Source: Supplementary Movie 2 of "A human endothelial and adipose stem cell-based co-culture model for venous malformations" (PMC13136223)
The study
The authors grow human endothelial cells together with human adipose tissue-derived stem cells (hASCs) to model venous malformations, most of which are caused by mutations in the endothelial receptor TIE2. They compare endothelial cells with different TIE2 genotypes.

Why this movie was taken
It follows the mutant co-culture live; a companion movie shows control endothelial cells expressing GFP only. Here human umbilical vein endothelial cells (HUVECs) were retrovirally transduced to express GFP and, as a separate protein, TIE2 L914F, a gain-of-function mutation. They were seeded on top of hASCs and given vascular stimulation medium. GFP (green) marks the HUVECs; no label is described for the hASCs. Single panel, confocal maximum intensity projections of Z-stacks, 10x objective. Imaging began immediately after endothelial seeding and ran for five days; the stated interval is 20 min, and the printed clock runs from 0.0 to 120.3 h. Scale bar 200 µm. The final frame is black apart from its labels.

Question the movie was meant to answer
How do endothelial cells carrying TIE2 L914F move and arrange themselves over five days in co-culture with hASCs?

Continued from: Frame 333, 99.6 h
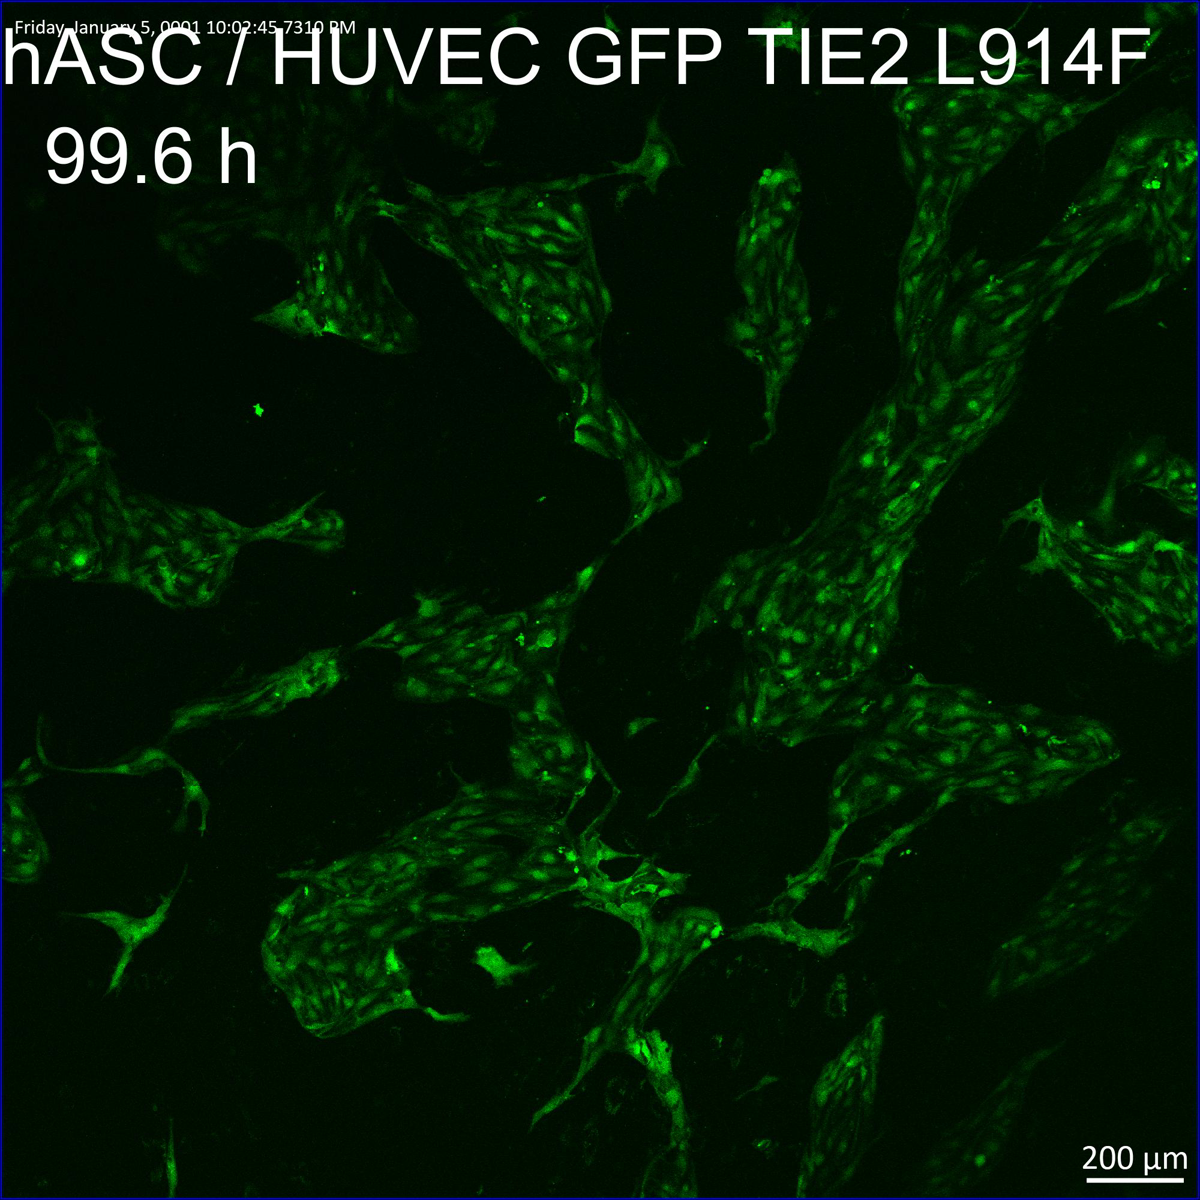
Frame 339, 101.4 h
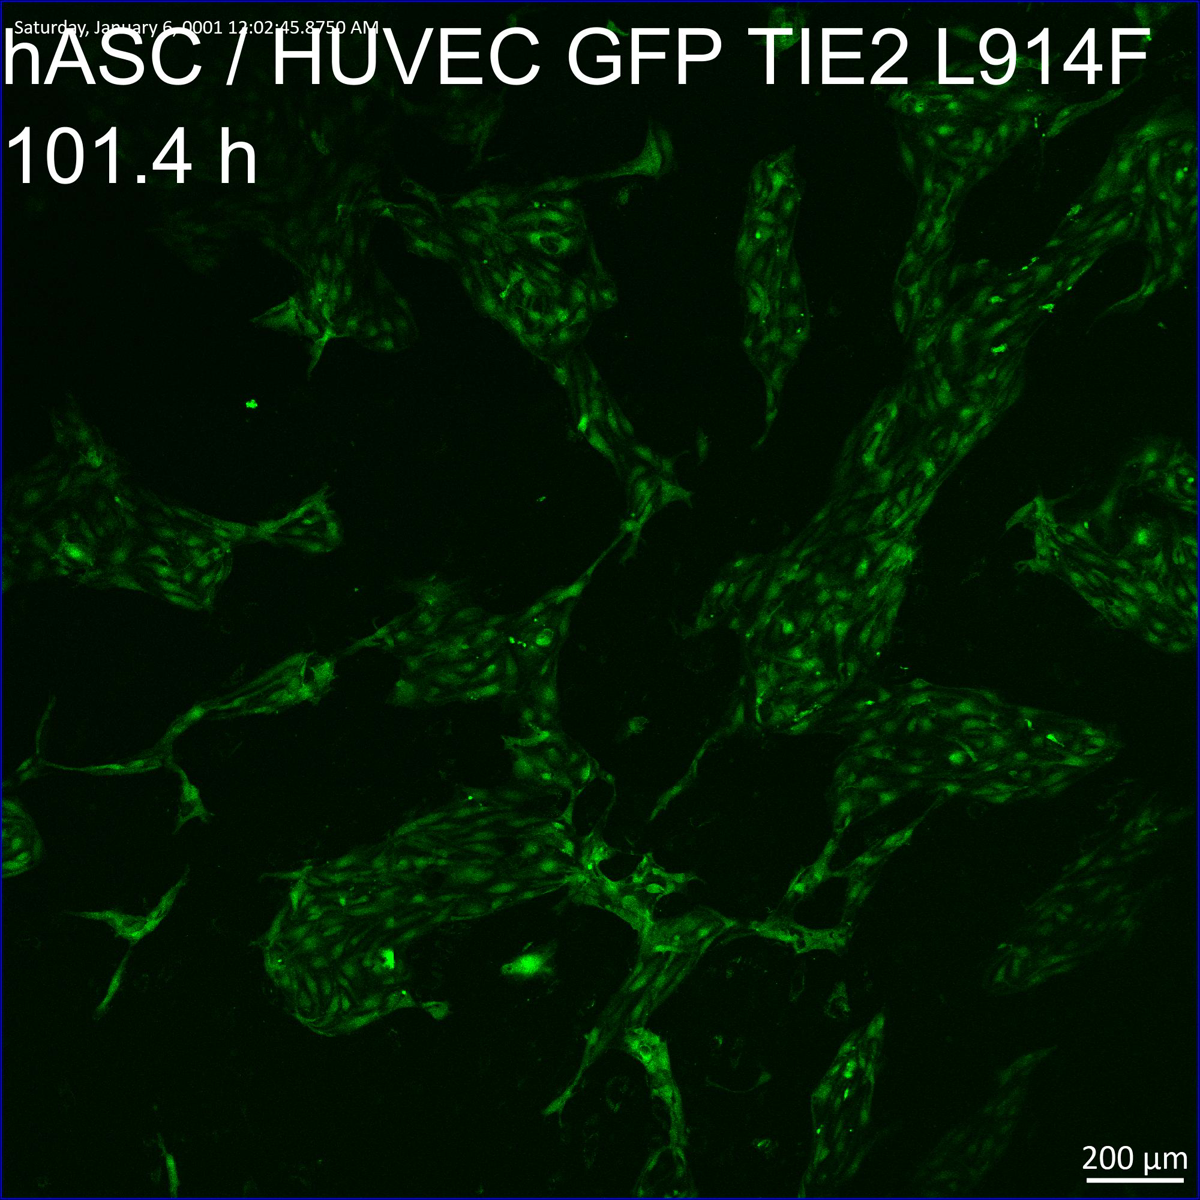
The HUVECs keep their lobes over this interval and remodel mainly at exposed edges and weak links. At the lower edge of the upper-left cluster, a small irregular tip appears by 99.9 h and lengthens into a tapered protrusion of roughly 70 µm by about 101 h, then changes little. Actin-driven probing of the hASC matrix is likely, but it has not contacted the left-hand cluster across the gap.

At the star junction, cells turn the slender contact with the right branch into a more continuous bridge, probably by spreading over it and adding junctions, and begin to close the opening above. The knot above loses most of its dim direct seam with the lower lobe by about 100.2 h, leaving a slit there that is spanned by thin strands. The neck has thus weakened further without parting.

The compact, bright cell or small group beside the lower lobe stays as bright and about as large as before, but crawls about 65 µm toward the star, roughly 30 µm/h, changing from a many-pointed to a tapered shape. Directed migration with rear retraction fits, and its steady brightness gives no sign of rounding for division. A ring-like outline in the upper central cluster may be a vacuole or pore, not a proven lumen.

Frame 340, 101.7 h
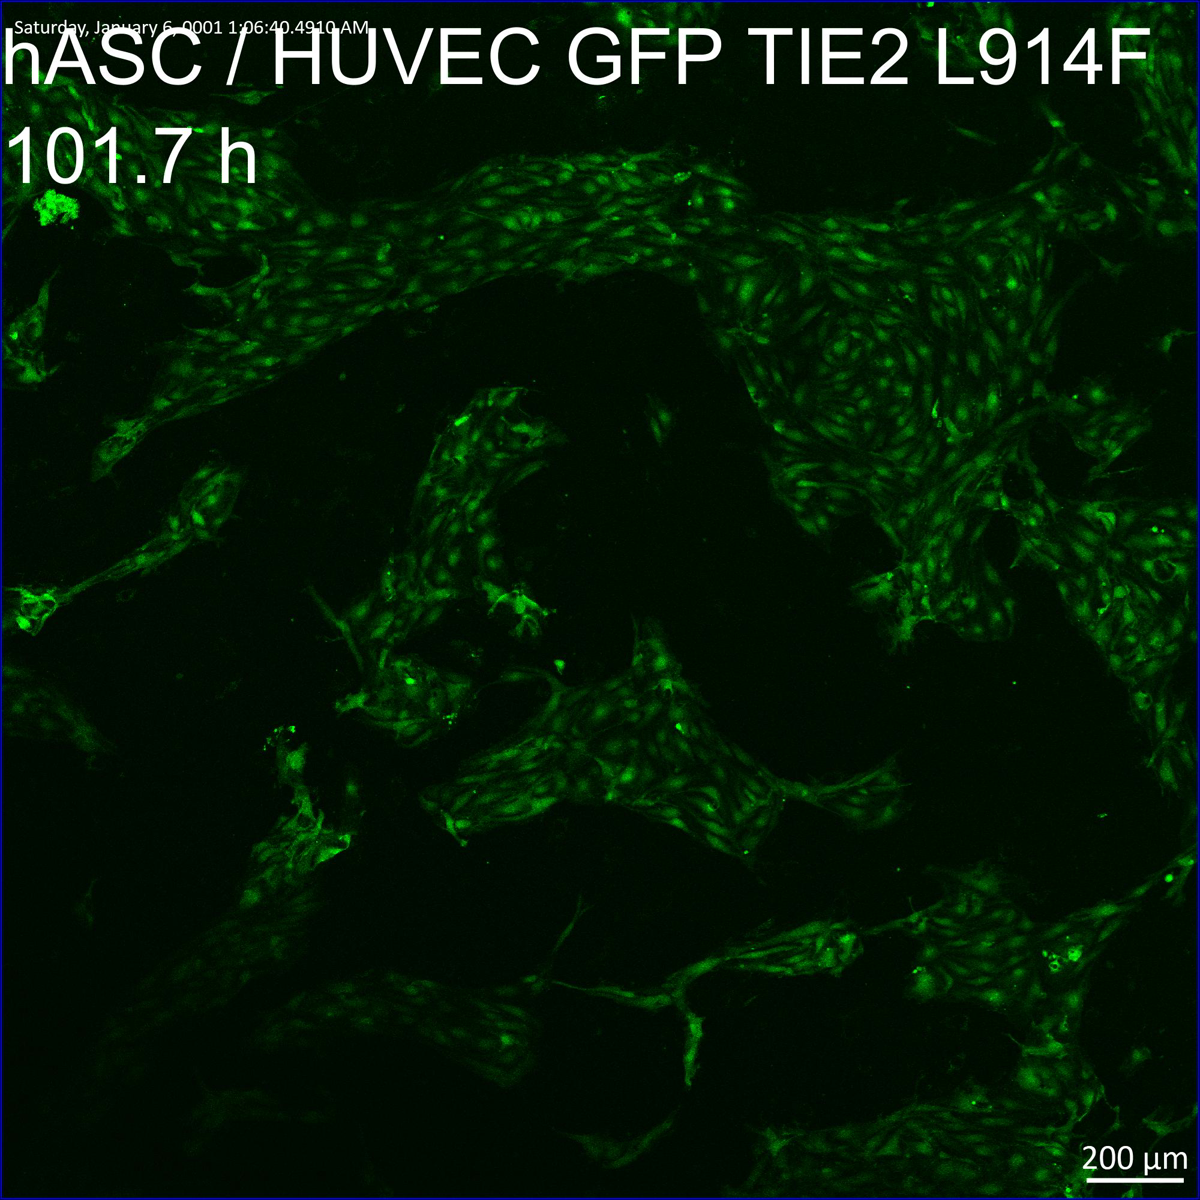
The HUVECs keep their local organisation, and their apparent sweep comes from handling of the culture. The left-hand cluster with its neck and tip, the branched strand and the lower lobe all shift together by roughly 1.2 mm and turn by about 10 degrees. Removal and replacement, perhaps for a medium change, would fit, especially as the small time stamp advances about 64 min. The star junction leaves the field, so its bridge can no longer be followed.

What looked like a dim upper-left cluster is the lower edge of an extensive, continuous HUVEC sheet, so the division into lobes described at 99.6 h was local rather than general. Within this sheet, neighbours curve into a whorl, as expected when elongated, adhesive cells align at high density.

The necks and thin links still in view survive. The strand's side branch loses its broad foot, suggesting retraction, while bright granules near the former ring-like cell could be blebs or debris. None of this isolates an L914F effect.

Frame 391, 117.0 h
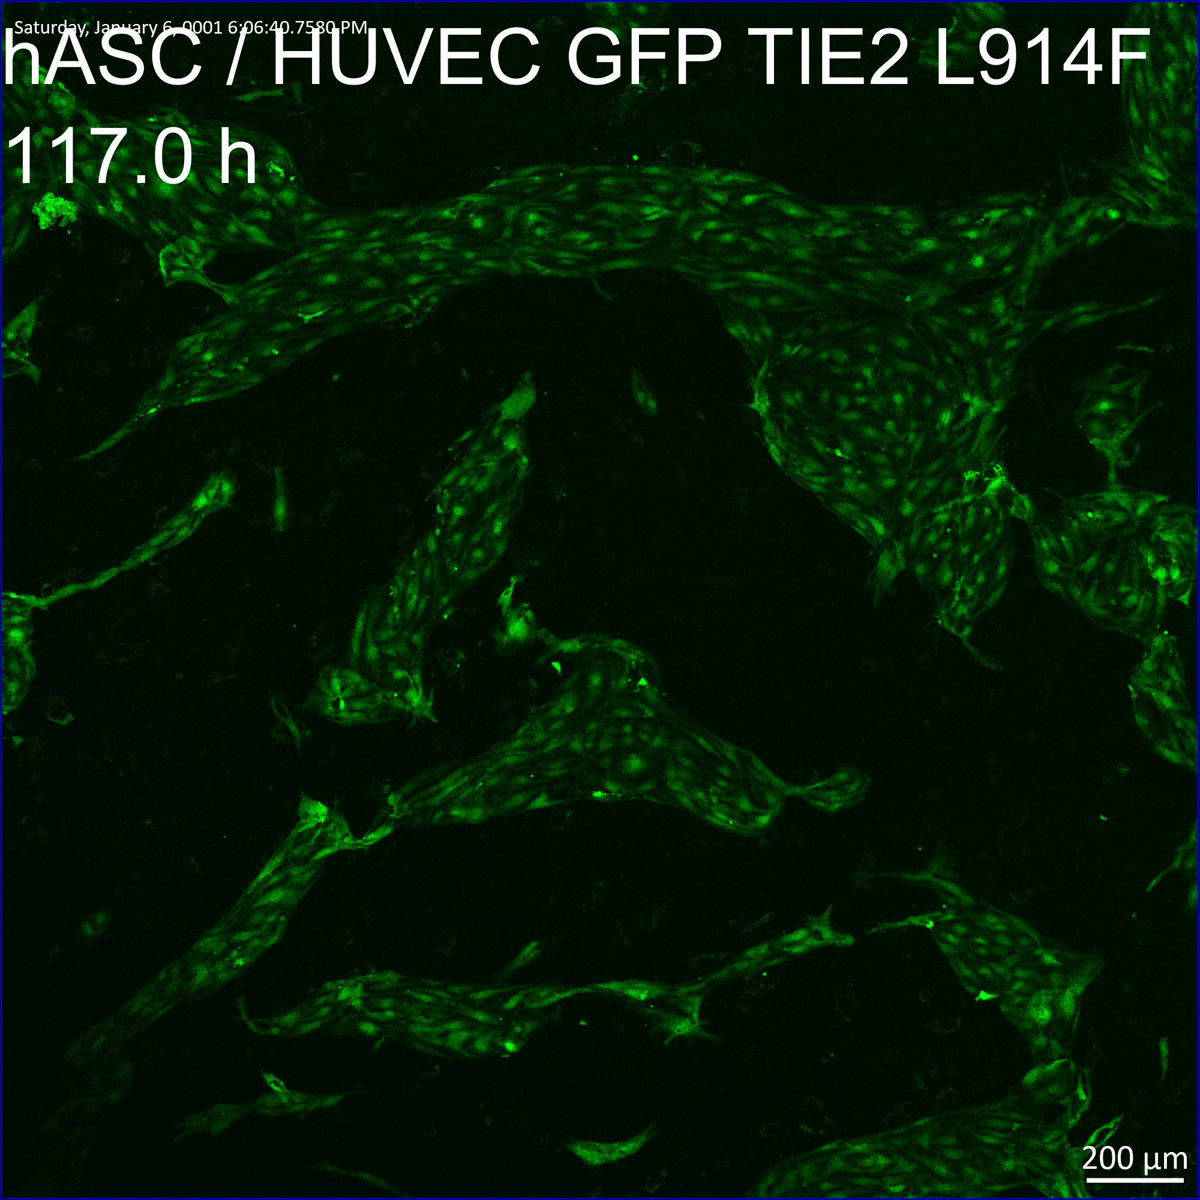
The HUVECs are again drawing their sheets into narrower, smooth-edged bundles. Along the upper band, cells become more parallel and its free end tapers to a point; the whorled sheet narrows, and its broad junction with the right-hand sheet becomes a short neck. Actomyosin tension along well-joined edges probably drives this, with cells crawling inward.

Links are meanwhile exchanged. A ragged group beside the central column separates by about 107 h, rounds up, then reaches the triangular cluster below by 117 h, so rounding here was compatible with living, adhesive cells. One cell left beside the column crawls away at roughly 10 to 15 µm/h. The lower-left bundle withdraws its old tail and reaches the triangular cluster through a thin bridge. The branched strand shortens its side branch, confirming retraction, and thickens its leftward link, but its rightward thread appears to break.

The clearer lower bundles probably reflect focus, not new cells. L914F's contribution remains unresolved.

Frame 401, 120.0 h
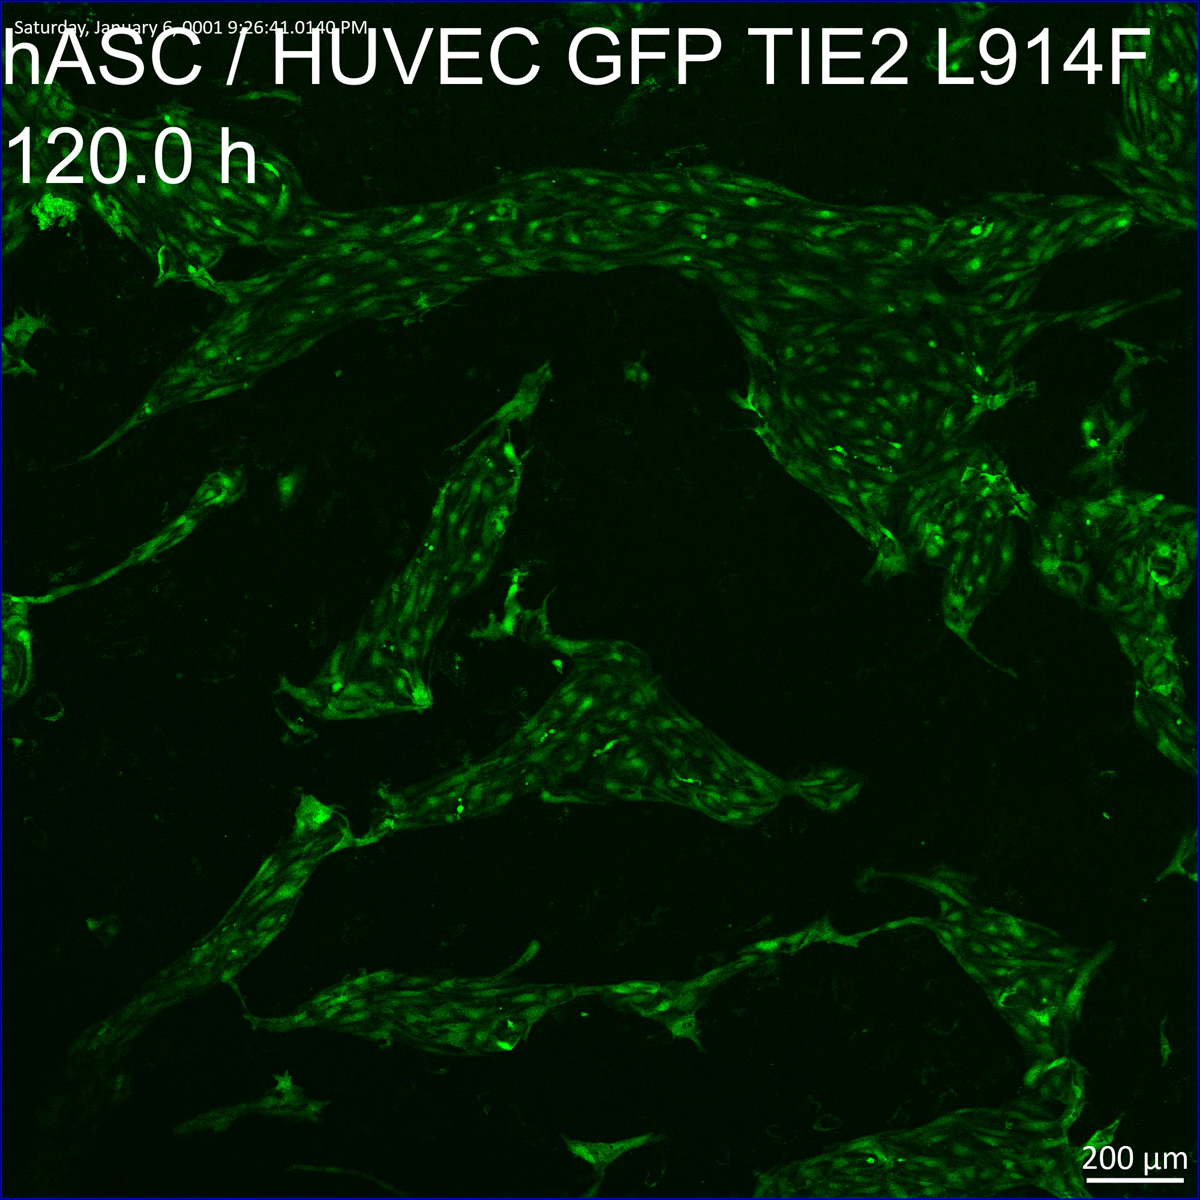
The HUVECs keep their broad bundles but remain mobile at the ends, still exchanging links on day five. The branched strand, separated from the lower-right bundle at 117.0 h, meets that bundle's fine process by about 117.6 h and then runs continuously into it, so a broken thread can be remade in under an hour. At its other end, cells reach the lower-left bundle through a fine process. Protrusions meeting and forming junctions would explain both links.

Other contacts weaken. The short neck between the whorled sheet and the right-hand sheet appears to open, and around 119 h the small island beside it loses the stalk that tied it to the right-hand sheet. The upper band's right end draws into a rounded tip with a narrow gap before the neighbouring sheet. Tension within each sheet probably exceeds what these few cells can hold. The cap of the central column stretches into a tapered tip, suggesting a leader cell, while two isolated spindle cells nearby shorten.

Overall, these HUVECs assemble wide, changeable bundles, up to about 330 µm across. In the GFP-only companion at this age, they form slender, branched cords and single cells around large spaces. The contrast fits an effect of L914F, but each condition is a single field and the mutant culture started denser.

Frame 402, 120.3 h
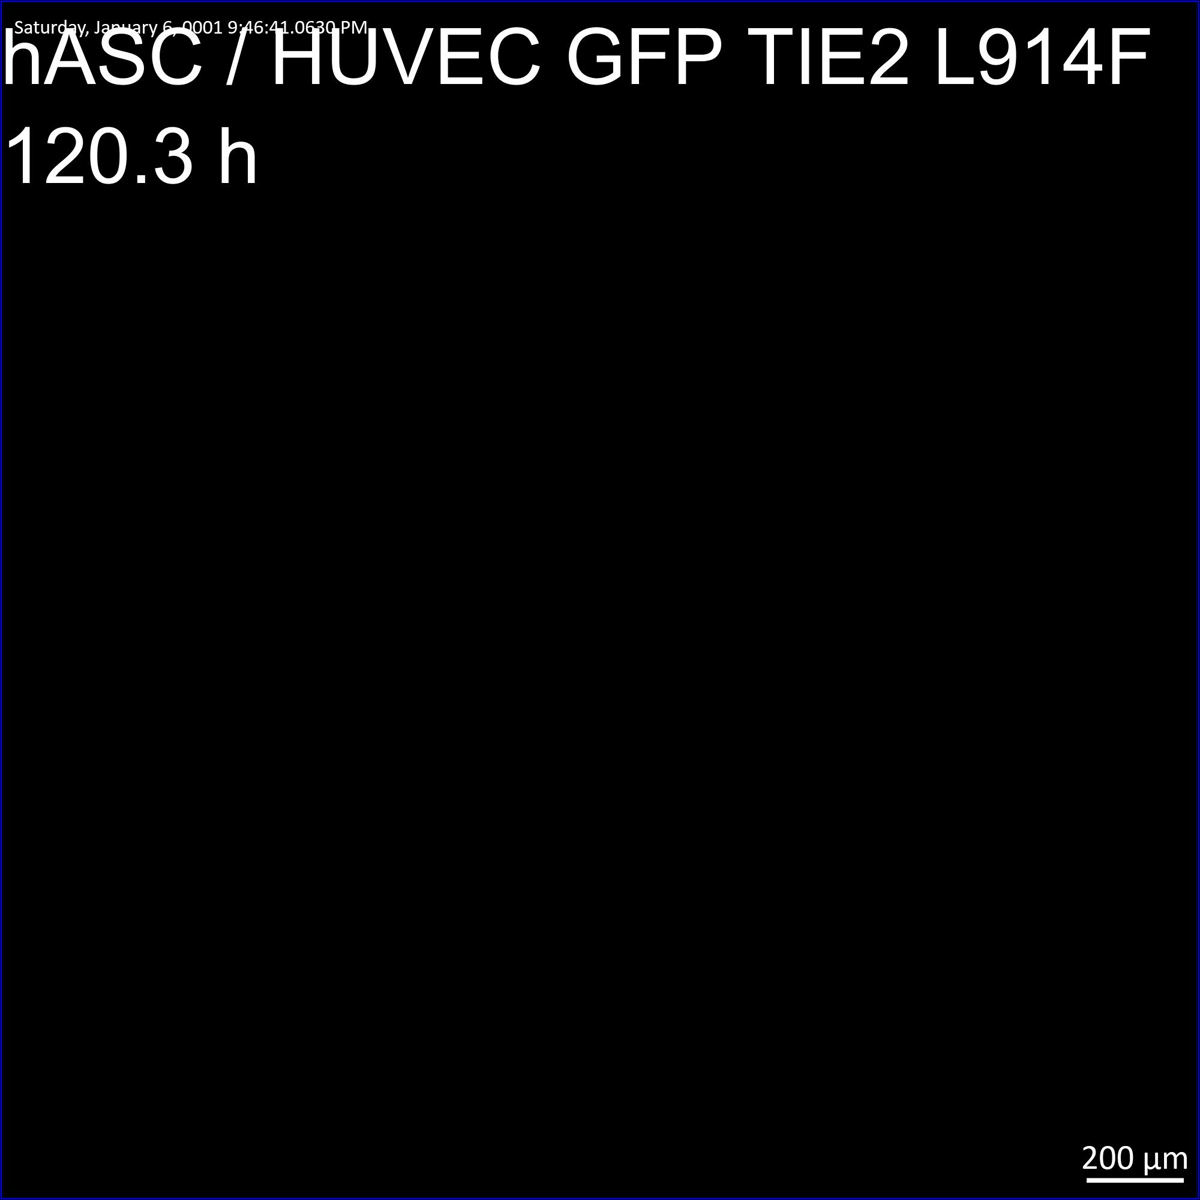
The HUVECs cannot be followed at the final time point, and nothing suggests that they died or lost their network. Cells, debris and faint background all vanish within the 20 min step, as in the blank frame at 13.5 h, after which living, aligned cells returned. Stable GFP and firmly attached, multicellular bundles could not disappear so uniformly. The companion culture's last image is itself cut off part-way, with cells intact in the finished part, so the run probably ended before this culture was scanned.

The last evidence on the cells is therefore from 120.0 h: scattered HUVECs had become broad bundles and sheets of aligned cells, whose cores outlasted the thin links that repeatedly broke and re-formed. That fits strong cell-cell adhesion and contraction, with protrusive cells exploring the hASC layer. Maximum projections hide depth, so whether the bundles are flat or hollow is unknown. At 120.0 h HUVECs cover about 30% of this field and lie mostly in large connected sheets; the GFP-only cells cover about 7%, as slender cords and single cells. Active TIE2 probably contributes to that difference, but unequal starting density and one field per condition leave it unproven.

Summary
HUVECs expressing GFP and TIE2 L914F assemble by migrating, dividing, adhering and probably contracting on unlabelled hASCs, which presumably supply matrix, growth factors and guidance. At 0.0 h they are mostly single, spread or spindle-shaped. By about 6.6 h they lie parallel in streams and arcs, and alignment strengthens to 16.5 h without continuous cords. Resolvable cell bodies rise by about a third from 16.5 to 41 h, with divisions visible, and then stay roughly level. From 20 to 57 h the cells condense into multicellular bundles joined by thin processes, while HUVEC-free spaces widen. Thin links repeatedly break and re-form. Between about 64 and 84 h bundles merge into broad sheets, which by 99.6 h are partly redrawn into smooth-edged lobes with narrow necks. They remain mobile at their tips to 120.0 h. The blank frames at 13.5 and 120.3 h are interrupted acquisitions, since the companion's images are cut off part-way at the same times. The jumps at 16.5, 57.3 and 101.7 h are rigid displacements with rotation, seen in the companion too, and reflect handling. The embedded time stamp spans about 140 h, with 5.6 h missing after 13.5 h, so printed times and rates are approximate.

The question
HUVECs carrying TIE2 L914F first align individually (0.0 to 16.5 h), then gather into bundles with unstable links (31.8 to 57.0 h), and finally form broad, closely packed assemblies separated by large HUVEC-free spaces (84.3 to 120.0 h). They do not settle into a stable network of fine cords. GFP-only HUVECs in the companion movie differ: neighbours align later and weakly, cells gather into small islands, and by 99.6 to 120.0 h most lie in slender, branching cords or singly. Their cell count peaks near 72.6 h and falls back close to its 16.5 h level, whereas the mutant count holds. At 120.0 h HUVECs cover about 30% of the mutant field and 7% of the control field. Broad sheets and sustained numbers therefore go with L914F, as in fibrin gels, where L914F HUVECs form enlarged channels instead of conventional tubes (PMC6710257). Cause is not proven: there is one field per condition, the mutant culture began with roughly 40% more cells, and the hASCs are unseen. Projections cannot show whether the sheets contain lumens; the authors mark a lumen only in the control movie, at 89.1 h.

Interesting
First, multicellular bundles outlast thin bridges, which often fail within hours and can be remade in under an hour. Tension may exceed what a few junctions can hold. The pattern is well supported, the mechanism only moderately. VE-cadherin imaging, laser cutting of bridges and myosin inhibition would test it, in both genotypes.

Second, mutant HUVECs align within about 6.6 h, while many neighbours are still separate and control cells show no shared orientation. hASC matrix may guide them before junctions do, but the control cells also had hASCs, so density or active TIE2 must matter as well. Seeding both genotypes at matched density, with labelled hASCs and fibronectin, would separate these.

Third, late assemblies are many cells abreast, about 290 µm wide in the right-hand stream at 99.6 h and 330 µm in the whorled sheet at 120.0 h. Because cell number is level after about 41 h, the sheets probably broaden by gathering, although division offset by loss is possible and counts in dense sheets are approximate. They could be flat or malformation-like channels. Optical sections with podocalyxin and collagen IV, whose polarity is disturbed in L914F channels (PMC6710257), EdU and death labelling, and TIE2 or AKT inhibition would distinguish these.

